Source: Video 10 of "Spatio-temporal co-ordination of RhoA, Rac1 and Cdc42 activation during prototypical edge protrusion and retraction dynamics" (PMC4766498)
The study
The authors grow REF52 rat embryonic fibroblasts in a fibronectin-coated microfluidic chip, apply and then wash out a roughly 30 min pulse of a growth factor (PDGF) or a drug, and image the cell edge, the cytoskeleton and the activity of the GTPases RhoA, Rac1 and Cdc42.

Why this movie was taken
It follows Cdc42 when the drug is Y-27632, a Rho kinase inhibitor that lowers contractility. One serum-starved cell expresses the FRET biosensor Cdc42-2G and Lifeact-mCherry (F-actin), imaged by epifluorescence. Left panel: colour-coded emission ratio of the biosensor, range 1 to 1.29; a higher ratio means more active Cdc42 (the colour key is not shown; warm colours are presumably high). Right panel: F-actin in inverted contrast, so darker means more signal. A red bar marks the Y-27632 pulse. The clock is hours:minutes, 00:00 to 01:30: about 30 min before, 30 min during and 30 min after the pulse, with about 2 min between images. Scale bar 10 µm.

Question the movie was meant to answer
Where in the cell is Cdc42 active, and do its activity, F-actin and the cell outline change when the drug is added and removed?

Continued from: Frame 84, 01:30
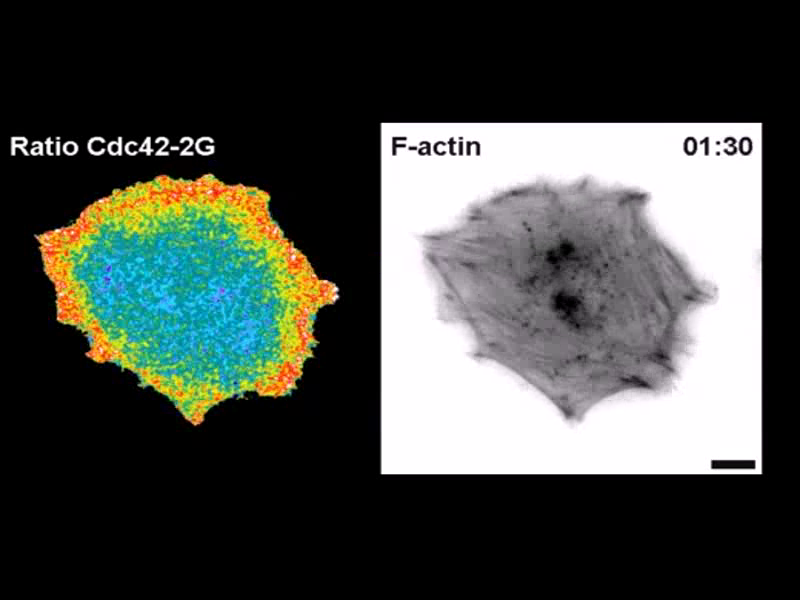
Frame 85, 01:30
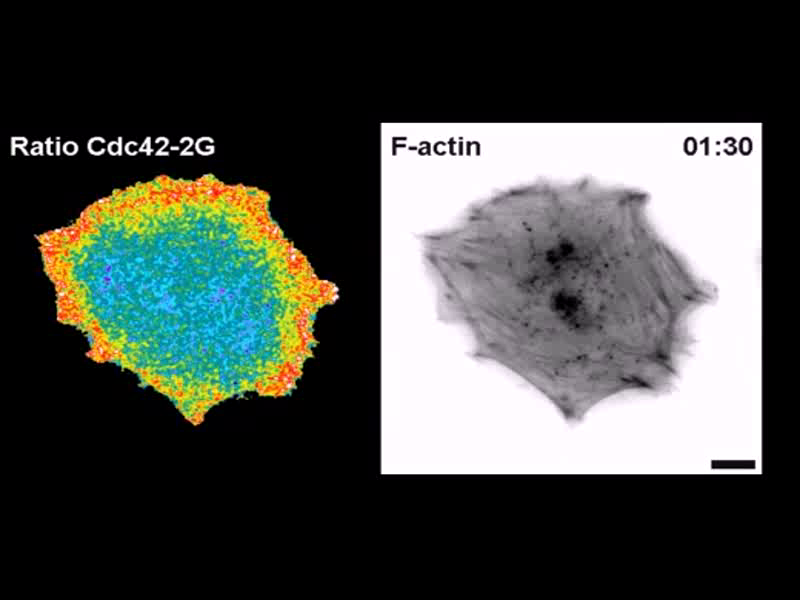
The cell shows no new behaviour here: the clock is still 01:30, and the outline, F-actin and Cdc42-2G pattern are those of the time point already described. The apparently crisper bundles are an image-quality difference, not further assembly, and the match cannot tell us that the cell has reached a steady state.

The last recorded state is therefore a cell about 30 minutes into washout, with stress fibres ending in dense streaks at the margin, taut concave edges between anchors and two central F-actin aggregates still present. Active Cdc42 remains in the rim and low in the centre, even with these bundles restored. Contractile actin has thus largely recovered, while the cell's shape has not simply returned to its starting form, probably because some anchors were lost or replaced along the way.

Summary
This fibroblast balances Rho kinase–driven myosin tension, carried by stress fibres between anchored points, against actin protrusion, which Cdc42 promotes at the edge. From 00:00 to 00:30, without drug, the cell keeps its fibres while its margin cycles between spreading and pulling in, and active Cdc42 stays in the rim. From 00:32, Y-27632 tips the balance. The dense actin in the anchored process is largely lost by 00:36 and distinct stress fibres by 00:42, probably through less myosin activity and more cofilin severing; faint traces survive along the lower flank. The cell spreads by about 20% by 00:50, extending local lamellae, a foot and two end processes, while large podosome-like or ruffle-like F-actin masses grow and move inside it (00:42–01:00). After washout at 01:02, spikes sharpen first, the anchored process retracts from 01:08, and clear bundles return from about 01:12. By 01:30 the cell has rebuilt its fibres and taut concave edges, its area is within about 3% of the 00:30 value, and most peripheral masses are gone, but its anchors and outline differ from the start.

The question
Partly answered. Cdc42 activity is high around the rim and low in the centre in every frame, although thin edges could exaggerate this. F-actin and outline change clearly and reversibly. Cdc42 also changes in step with the drug, but only at the outermost edge: within four minutes the outer 2 µm or so exceeds every pre-drug value, it stays on a plateau during the pulse, and by 01:04–01:08 the high-ratio area has fallen by about a third. It rises again from 01:14 as the upper margin spreads, and ends above the 00:30 level. The timing supports a modest drug effect, coupled to protrusion. It is not proof: the rim had already drifted upward before the drug, there is no vehicle pulse, and in the paper's companion movies the RhoA-2G and Rac1-2G sensors also read higher at the edge during Y-27632, so a shared response or a thinner edge could contribute. In the companion PDGF movie, the Cdc42-2G rim drifted by a similar amount before any stimulus.

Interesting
1. Large dotted F-actin masses grow during the pulse, travel outward and mostly shrink as fibres return. They may be podosome clusters competing with stress fibres for actin; one formed before the drug. Fibroblasts of this line build podosome-like adhesions where traction is low [PMC7070051], and central F-actin clusters also enlarge during Y-27632 and fade after it in the companion RhoA cell, again after first appearing before the drug. Confidence is moderate for the competition, low for the identity. Test with cortactin, Tks5 and vinculin labelling, TIRF imaging and a matrix-degradation assay.

2. The Cdc42-2G ratio beneath these masses is about the same as in other interior regions equally far from the edge, so they may not need locally high Cdc42 activity. Confidence is low, because whole-depth epifluorescence could hide activation at the base. Test with TIRF–FRET, a non-binding sensor control and acute Cdc42 inhibition.

3. Spikes sharpen about ten minutes before bundles reappear, and the long-anchored process begins to retract at 01:08, also before clear bundles, then draws back about 10 µm in ten minutes. Tension may recover in the cortex first, then break weak adhesions, leaving a new set of anchors. In the companion VASP movie, adhesions dim within minutes of Y-27632 and only partly recover by the end, which fits weakened anchors. Confidence is moderate for the order, low for the cause. Test with traction-force microscopy, phospho-myosin staining at timed washouts and paxillin imaging.

